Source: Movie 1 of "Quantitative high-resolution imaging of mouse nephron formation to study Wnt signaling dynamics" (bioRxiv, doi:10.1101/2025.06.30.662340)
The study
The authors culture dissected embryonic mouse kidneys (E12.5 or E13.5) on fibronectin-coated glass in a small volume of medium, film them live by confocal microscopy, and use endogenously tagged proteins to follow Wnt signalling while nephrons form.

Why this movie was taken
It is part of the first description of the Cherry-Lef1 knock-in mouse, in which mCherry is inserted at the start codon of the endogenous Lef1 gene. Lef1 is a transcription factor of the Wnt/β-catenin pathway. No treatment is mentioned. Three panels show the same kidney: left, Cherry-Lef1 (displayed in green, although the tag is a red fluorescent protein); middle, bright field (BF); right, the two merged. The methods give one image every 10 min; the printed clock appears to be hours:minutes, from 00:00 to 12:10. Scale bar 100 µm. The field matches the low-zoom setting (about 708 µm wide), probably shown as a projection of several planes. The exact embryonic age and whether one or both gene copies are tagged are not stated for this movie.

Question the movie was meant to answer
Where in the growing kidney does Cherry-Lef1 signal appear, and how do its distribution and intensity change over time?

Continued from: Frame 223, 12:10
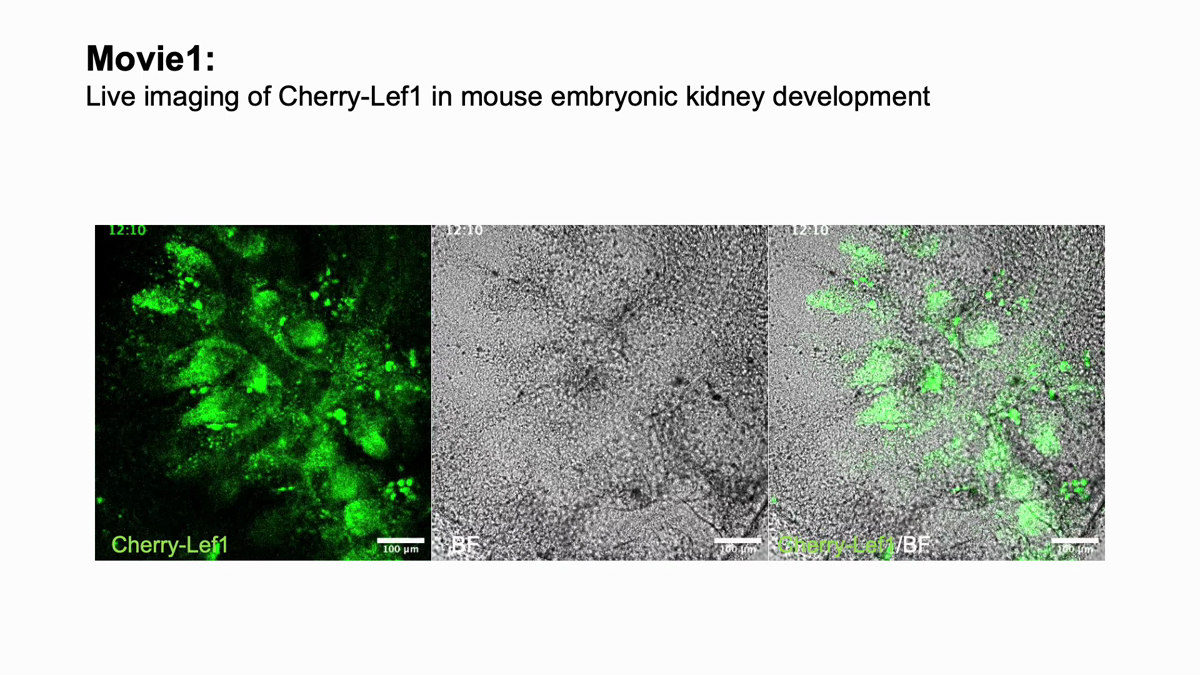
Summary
From other work, ureteric bud Wnt9b induces nearby nephron progenitors to aggregate and become epithelial vesicles. Stabilised β-catenin acts with TCF/Lef factors in this process, and Lef1 marks committed aggregates (PMC7228766). At 00:00, Cherry-Lef1 already marks discrete patches, and two near the pole surround β-catenin-lined cavities in the Venus recording of this same kidney, so nephron formation was under way. By 03:10, two patches inside the convex margin are brighter and sharper, and by 06:20 four wedges form a row there, with a fainter patch near the opposite flank. By 09:40 interior domains resolve, a newer wedge condenses deep to the flank patch, and those near the pole sharpen. By 12:10, several are compact and rounded around a Lef1-poor strip, which β-catenin-Venus shows to be a bud branch. This staggered sequence suits asynchronous nephron formation by resident cells. Lef1 itself resolves no lumen, but β-catenin foci lie inside the central and polar domains. The explant also spreads greatly: the distance between the curved band and the pole cluster grows from about 250 to 400 µm, and most of the margin has left the field by 09:40. Thinning may therefore move structures into and out of the imaged depth.

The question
The movie answers this partly. It shows the distribution fairly clearly: Cherry-Lef1 forms separate domains beside the bud tree, few and mostly diffuse at 00:00, a peripheral row by 06:20, and additional interior and polar domains at 09:40 and 12:10. The ureter or bud trunk and the central bud branch stay low. Intensity appears to rise at different times, early in the upper wedges and later in the interior. Apparent losses need care: one bright cluster dims from 00:00, largely disappears by about 04:00 and probably returns by 08:00, with its β-catenin fading and returning in parallel, so depth is the likelier cause. The upper wedges clip the display around 08:00–09:40 and dim by 12:10 as the adjacent bud tip blurs. Focus, projection and clipping prevent a secure measure of protein change. The intense mobile spots should be excluded from measurement.

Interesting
1. Neighbouring Lef1 domains mature out of step: the outer wedges rise first, and interior sites are still strengthening after 09:40. Each site may start its own induction programme. I am moderately confident of the timing, but the apparent levelling of the upper wedges is partly display clipping and focus, so a set level of Lef1 is unproven. Depth-corrected single-nucleus tracking with a constitutive nuclear reporter would test this.

2. The wedges face each other in pairs across clefts between neighbouring bud trees, with their narrow ends toward the tips. In three of them by 08:00, β-catenin runs lengthwise from the tip. I am confident of the bud and nephron reading, but not of the thin Lef1-positive lines that edge the bud branch by 12:10. These may be stromal cells; staining for Six2, Foxd1 and Lef1 in optical sections would place them.

3. Intense spots repeatedly regroup while Lef1 domains stay coherent. They may be macrophages, blood cells or dying cells, some confined to vessels; macrophages are known to move through cultured embryonic kidneys and to lie beside vessels (PMC6374076). I am fairly confident that they are a separate population. They lack matching β-catenin-Venus signal, which argues somewhat against broad autofluorescence. Untagged littermates would test that directly; F4/80, Ter119, CD31 and cleaved caspase-3 staining would distinguish the candidates.

